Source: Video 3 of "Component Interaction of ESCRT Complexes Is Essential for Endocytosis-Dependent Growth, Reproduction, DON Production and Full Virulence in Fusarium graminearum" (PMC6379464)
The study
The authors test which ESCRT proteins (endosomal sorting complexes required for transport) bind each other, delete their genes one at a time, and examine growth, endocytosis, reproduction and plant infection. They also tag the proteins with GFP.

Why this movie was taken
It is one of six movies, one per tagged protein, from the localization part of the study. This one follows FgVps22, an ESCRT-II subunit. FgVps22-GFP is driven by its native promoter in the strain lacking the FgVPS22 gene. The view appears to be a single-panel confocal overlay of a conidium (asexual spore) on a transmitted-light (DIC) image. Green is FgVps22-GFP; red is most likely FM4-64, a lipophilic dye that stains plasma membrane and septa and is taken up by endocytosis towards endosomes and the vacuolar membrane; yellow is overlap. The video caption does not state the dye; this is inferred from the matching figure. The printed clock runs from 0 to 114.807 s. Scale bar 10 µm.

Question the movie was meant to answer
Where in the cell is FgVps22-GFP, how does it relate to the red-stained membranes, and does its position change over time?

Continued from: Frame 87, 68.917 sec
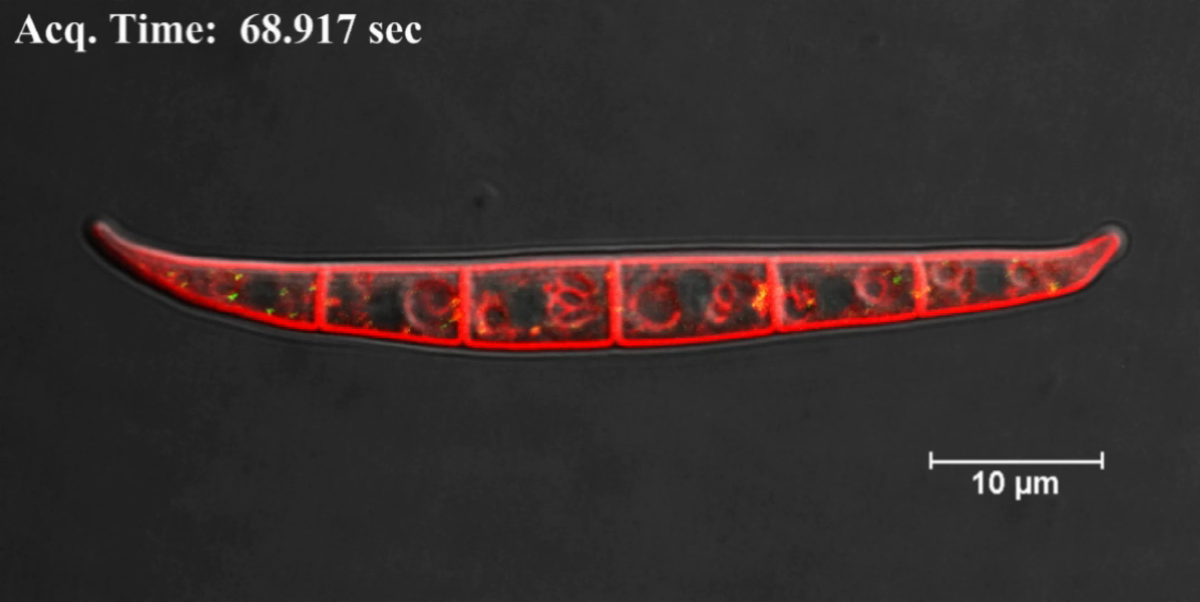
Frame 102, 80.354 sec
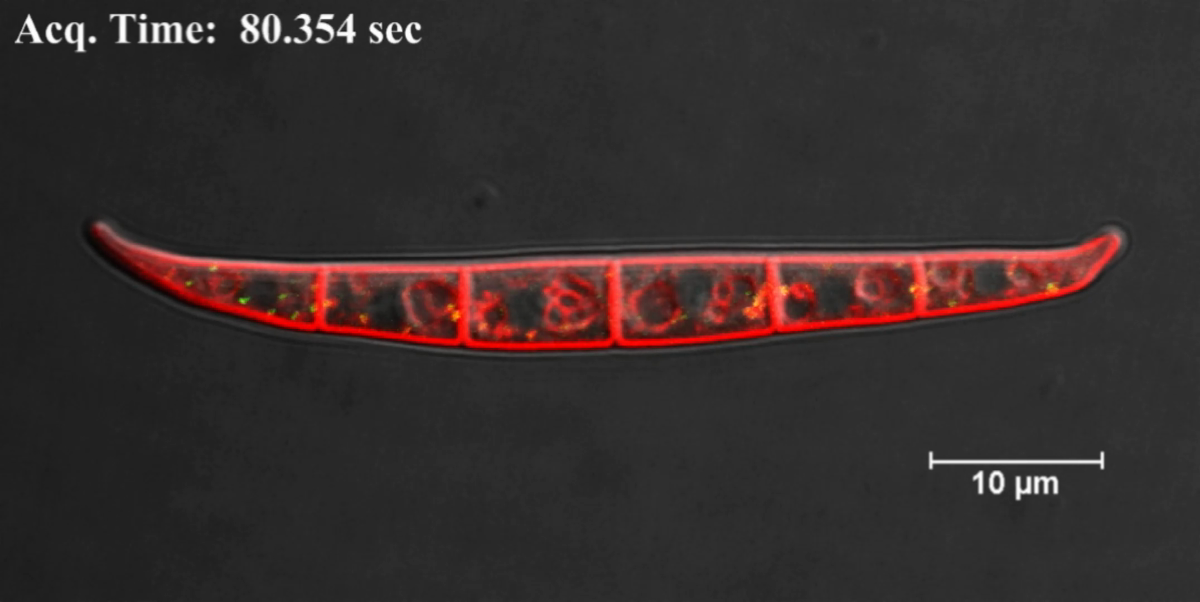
A vacuole-like compartment in the fifth cell enlarges in section while Vps22-bearing endosomes loosen again in the fourth. Beside the septum shared with the fourth cell, the folded dyed membranes above the fifth cell's small lumen collapse into a compact cap within the last four-second step, and the dark lumen roughly doubles in area. Vacuoles coalescing, one compartment unfolding or a roll into the section could each do this; no fusion event is resolved.

In the fourth cell, the group stays packed against the septum for two scans, then spreads into a trail reaching back toward the adjoining rings and the lower side. The dye-overlapping punctum just across the septum brightens steadily from the start of the interval, before the group loosens, and it stays at the place where signal lay in earlier scans. Its brightening therefore gives little support for transfer through the pore.

The fourth cell's large vacuole-like ring, which earlier carried no evident Vps22 cluster, briefly gains puncta at its lower rim. Only a small spot remains there in the last scan, which suggests passing contact rather than stable docking, though Vps22 release or focus would look similar. In the third cell, the lobed rings become more compact while the lower puncta dim in place.

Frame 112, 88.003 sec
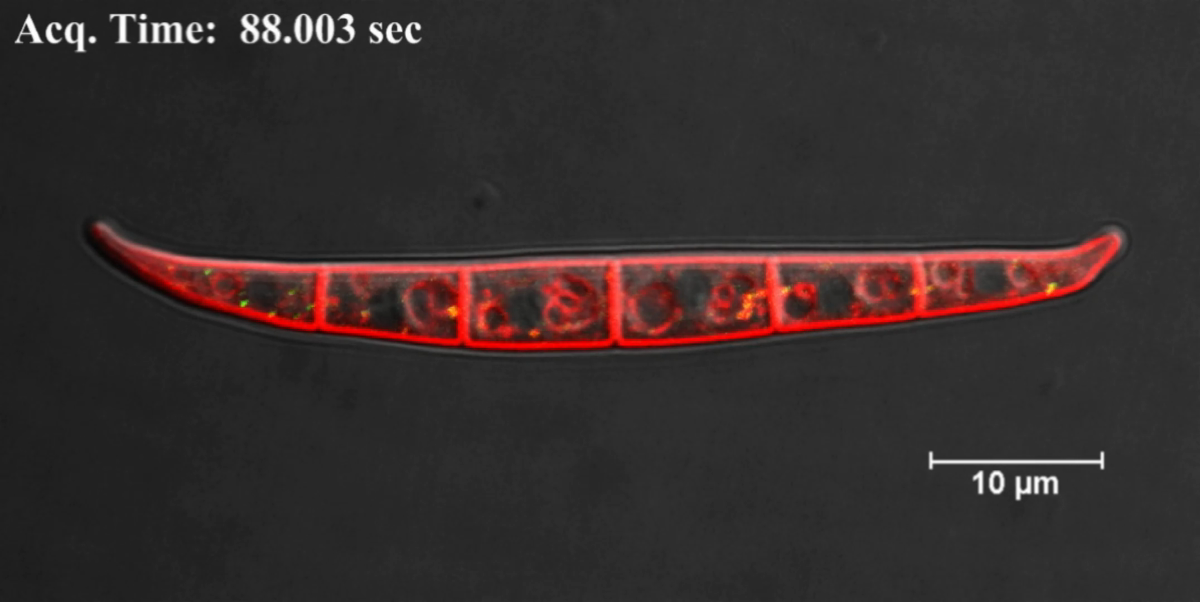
FgVps22-bearing endosomes condense and then spread again inside the fourth cell's gathering zone. The trail beside the septum shared with the fifth cell first draws into a bright, branched cluster near the adjoining rings. About four seconds later it loosens into a chain of dye-overlapping puncta between those rings and the septum. Repeated regrouping without leaving the site fits weak tethering or crowding between vacuoles and septum, with local jostling, though changes in focus could alter the apparent brightness.

The same cell's large vacuole-like ring becomes rounder and better defined as the last spot at its lower rim fades, further evidence that the contact was passing. In the third cell, the punctum below the dark body holds its place through both steps while the rings above change outline, so it is not simply carried along with them. Those rings still contain separate lumens divided by dyed membrane, which argues against the vacuoles having merged when they looked more compact. Puncta remain just across the fourth–fifth septum, but none is seen passing through.

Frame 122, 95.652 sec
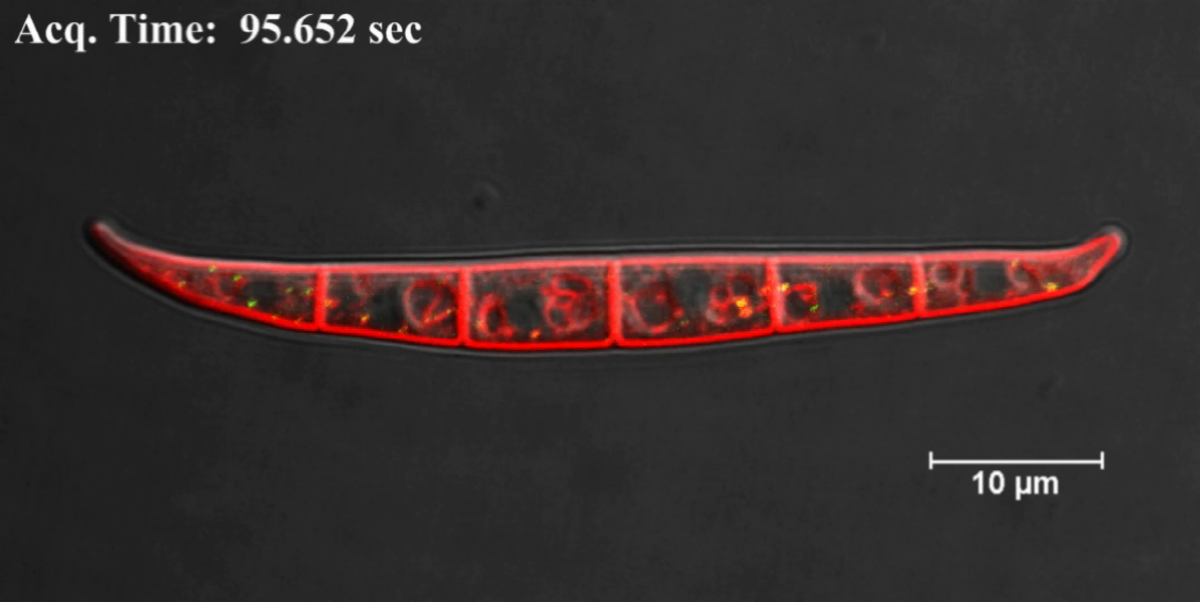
FgVps22-bearing endosomes now concentrate on both sides of the septum shared by the fourth and fifth cells. In the fourth cell, the chain in the gathering zone first draws into a bright, branched group, then about four seconds later condenses into a compact, dye-overlapping mass against the adjoining rings. Over that last step, the punctum just across the septum brightens and a GFP-dominant spot appears beside the fifth cell's small ring. Transfer through the septal pore could explain this, but puncta were already there and the main mass has moved away from the septum, so local movement, Vps22 recruitment or focus fits better.

In the first cell, the GFP-dominant punctum that stayed on the tip side of the dark body begins to shift beneath it, by about half a micrometre over two steps.

In the second cell, the bright punctum near the septum shared with the third fades. The curved membrane already inside the neighbouring ring swings into a V-shape, with small GFP spots along its lower arm. Overlapping vacuoles or an infolded one could produce this; division is not shown.

The third cell's lower punctum stays beneath the dark body as the small ring reshapes, further supporting local confinement.

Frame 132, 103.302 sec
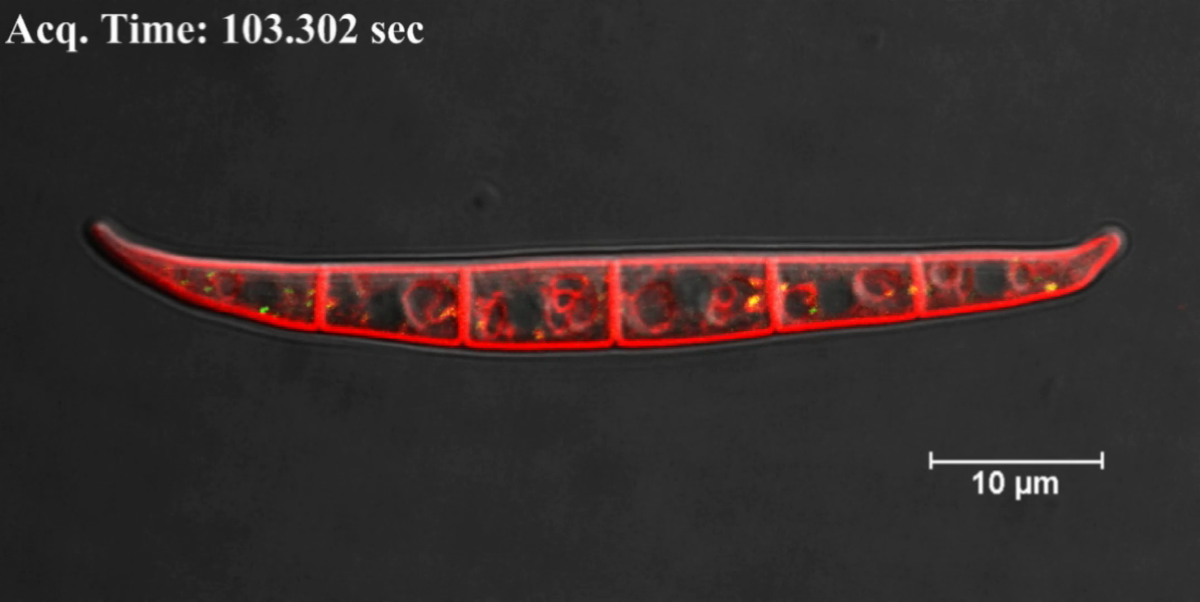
FgVps22-bearing endosomes in the fourth cell move from the vacuole side of their gathering zone to its septal side. The compact, dye-overlapping mass against the adjoining rings shifts over two scans by just under a micrometre toward the septum shared with the fifth cell, then splits into an upper and a lower group while one ring becomes clearer. The endosomes therefore do not seem firmly docked on that vacuole. Just across the septum, puncta do not increase as the mass approaches, which gives no support for transfer through the pore.

In the first cell, the bright GFP-dominant punctum pauses for one scan, then steps about 0.75 µm under the dark body toward the septum side. That is at least 0.2 µm/s, so a motor or cytoplasmic flow could carry it; one step cannot tell.

In the third cell, the punctum beneath the dark body again keeps its place and about the same brightness, as small Vps22 spots appear beside the small ring and the larger ring complex.

In the second cell, the membrane inside the ring is squeezed to the lower side for one scan, then forms a curved fold again. A lasting infold or overlapping vacuole fits this better than division. Vps22 puncta also reappear between this ring and the septum shared with the third cell.

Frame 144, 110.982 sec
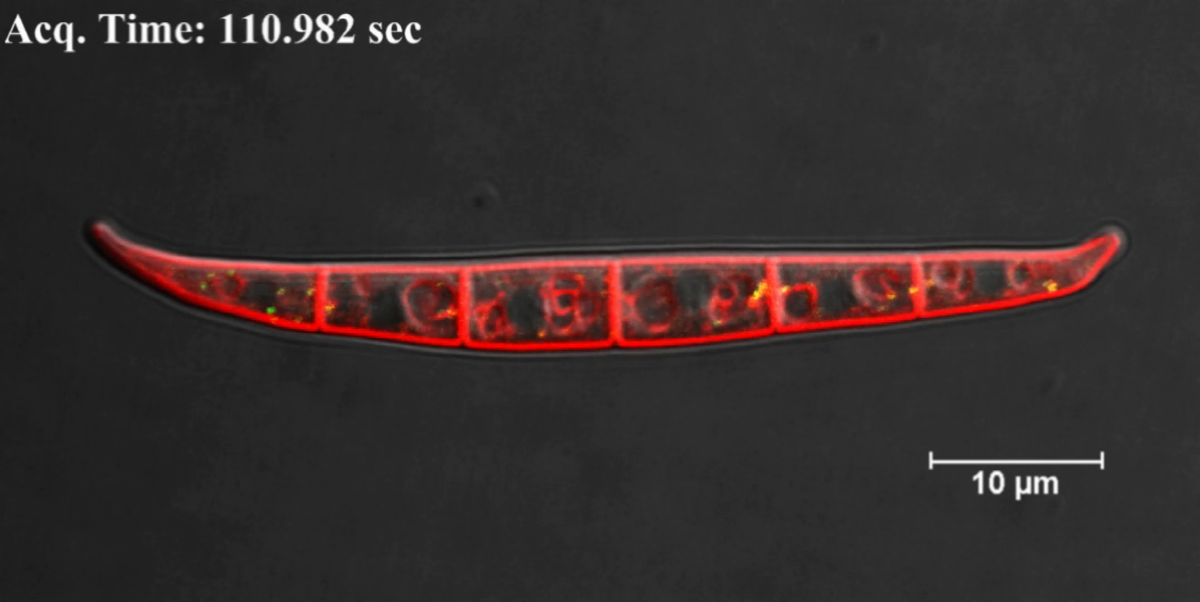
FgVps22-bearing endosomes in the fourth cell now press against the septum shared with the fifth, mainly in its upper half. The split group first crowds there, then about four seconds later forms an oblique band reaching back toward the adjoining small ring, while a few dye-overlapping spots stay beneath that ring. The gathering zone thus keeps its site while its endosomes regroup, and the vacuole beside it remains distinct, with no sign of fusion.

Across the septum, the dye-overlapping punctum on the fifth-cell side keeps its place and brightness, while the GFP-dominant spot beside that cell's small ring fades. The steady partner opposite a crowding group again gives no support for transfer, and suggests a punctum held beside the septum. No punctum is caught in the pore.

In the first cell, the GFP-dominant punctum continues along the lower side toward the septum shared with the second cell, by about 0.2 µm per step, so its displacement is sustained rather than a flicker.

In the third cell, the punctum beneath the dark body brightens, then dims without leaving its place as the larger rings change outline, so local confinement still fits best.

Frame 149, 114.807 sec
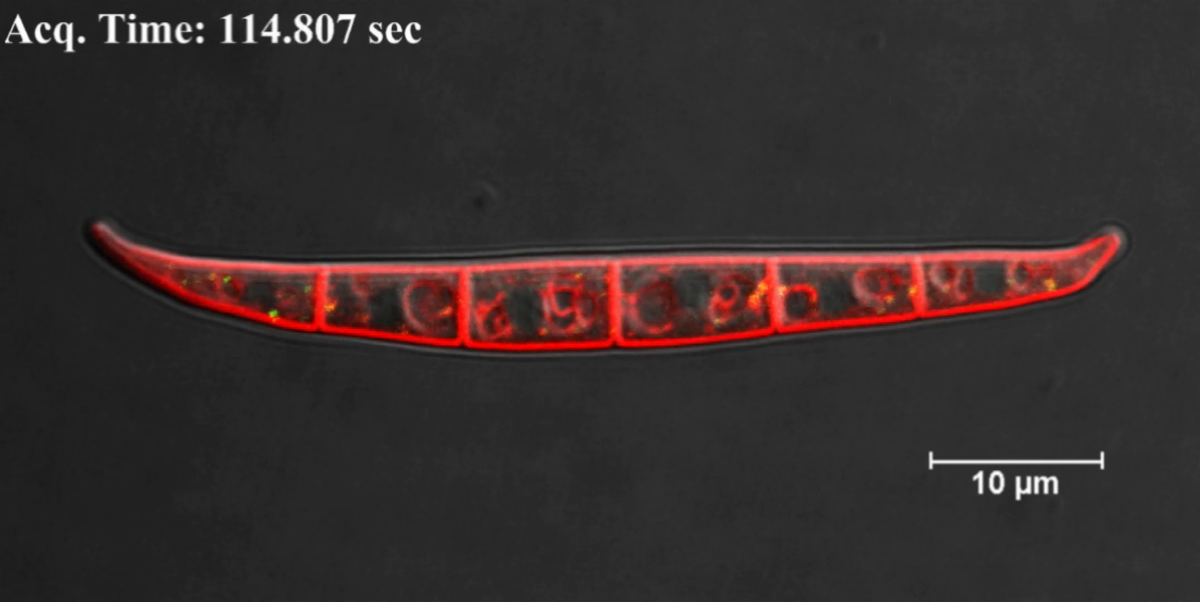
FgVps22-bearing endosomes in the fourth cell stay beside the septum shared with the fifth as their oblique band loosens into a dimmer patch, still mainly near the upper half. Some have probably dispersed or left focus, or Vps22 has returned to the cytosol. The dye-overlapping punctum just across the septum also dims in place, and none is caught in the pore, so transfer remains unproven. In the third cell, the punctum beneath the dark body again holds its place but is fainter. In the first, the GFP-dominant punctum reaches the lower side beyond the dark body, about 1.8 µm from its position at 88 s; the smaller one near the septum shared with the second was already there and dims.

The fourth cell's large vacuole-like ring opens into a broader curved profile with no Vps22 cluster on it, another change of shape or focus. Over the whole movie, Vps22 stays mainly on small, mostly dye-positive puncta, probably late endosomes, rather than evenly coating vacuoles or plasma membrane. Most of these puncta hold or return to local sites between scans, and one travelled slowly along its cell; neither fusion nor septal crossing was demonstrated.

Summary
In each of the conidium's six cells, endocytosed membrane passes through endosomes to vacuoles. In yeast, Vps22-containing ESCRT-II sits on endosomes, where it helps sort ubiquitinated cargo and start ESCRT-III assembly. Here the presumed FM4-64 already marks plasma membrane, septa, vacuole-like rings and small spots at 0 s, while FgVps22-GFP marks puncta in every cell, mostly dye-positive and probably late endosomes.

Most puncta stay local: about 65% of bright ones have a bright punctum within 0.4 µm in the next scan and 35% after 38 s, against about 5% by chance. In the fourth cell a group repeatedly tightened and loosened beside the septum shared with the fifth, from about 11 s to the end. A third-cell punctum beneath the dark body held its place, within about a micrometre, through nearly the whole movie, while that cell's total Vps22 signal fell roughly fourfold with little change in dye. One first-cell punctum did travel, about 1.8 µm from 88 to 115 s. Around the fifth cell's larger ring, puncta gathered near 54 s, but the brightest was gone by 61 s. Vacuole-like rings changed outline, from reshaping or rolling through focus. Neither endosome–vacuole fusion nor passage through a septum was demonstrated.

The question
The movie answers the question largely. FgVps22-GFP lies in cytoplasmic puncta, often beside vacuole-like rings or septa, without evenly coating those rings or the plasma membrane (for example 0, 54 and 115 s). Most puncta overlap the dye, consistent with endosomes, although first-cell puncta carry the least dye for their GFP. Their positions do change, mostly by under a micrometre: compare 0 with 19 s for regrouping in the fourth cell, and 88 with 115 s for the first-cell punctum moving beneath the dark body. Persistent puncta can be followed at about four seconds per step, but those that vanish between scans cannot. Endosome identity, Vps22 exchange and the mechanism of movement remain open, and the dye's identity is inferred. Some rings could be late endosomes rather than vacuoles, because FgRab7 marks ring-like late endosomes in this species (PMC10441910).

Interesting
First, puncta recur near the middle of four of the five septa, where a pore would lie, and in the fourth cell a whole group gathers there opposite a steady fifth-cell punctum. Signal even lay over the fifth–sixth septum near 8 and 69 s. In other ascomycetes, Woronin bodies are tethered at septal pores (PMC5345055); whether endosomes are held similarly is my guess. I am confident of the recurrence, but not of its cause. Fast volumetric imaging with a pore marker, and photobleaching of one cell, would separate tethering, crowding and transfer.

Second, the travelling first-cell punctum lost about half of its dye overlap between the first and last thirds of the movie. It may have left neighbouring dyed membrane, or Vps22 may sit there on another compartment. I am moderately sure of the pattern, but channel timing and the tapering cell could contribute. Simultaneous two-channel imaging with Rab5 and Rab7 markers, across many conidia, would test it.

Third, the fifth cell's small lumen beside the septum shared with the fourth is present from 0 s (about 0.5 µm²) beneath folded, densely dyed membrane. Between 76 and 80 s the folds collapse and the lumen roughly doubles, reaching about 1.3–1.5 µm² from 88 s to the end. Vacuoles may have coalesced or one unfolded, or the compartment rolled into focus; the lasting change favours real remodelling, with moderate confidence. Z-stacks with a luminal vacuole dye, such as CMAC, would measure its volume.

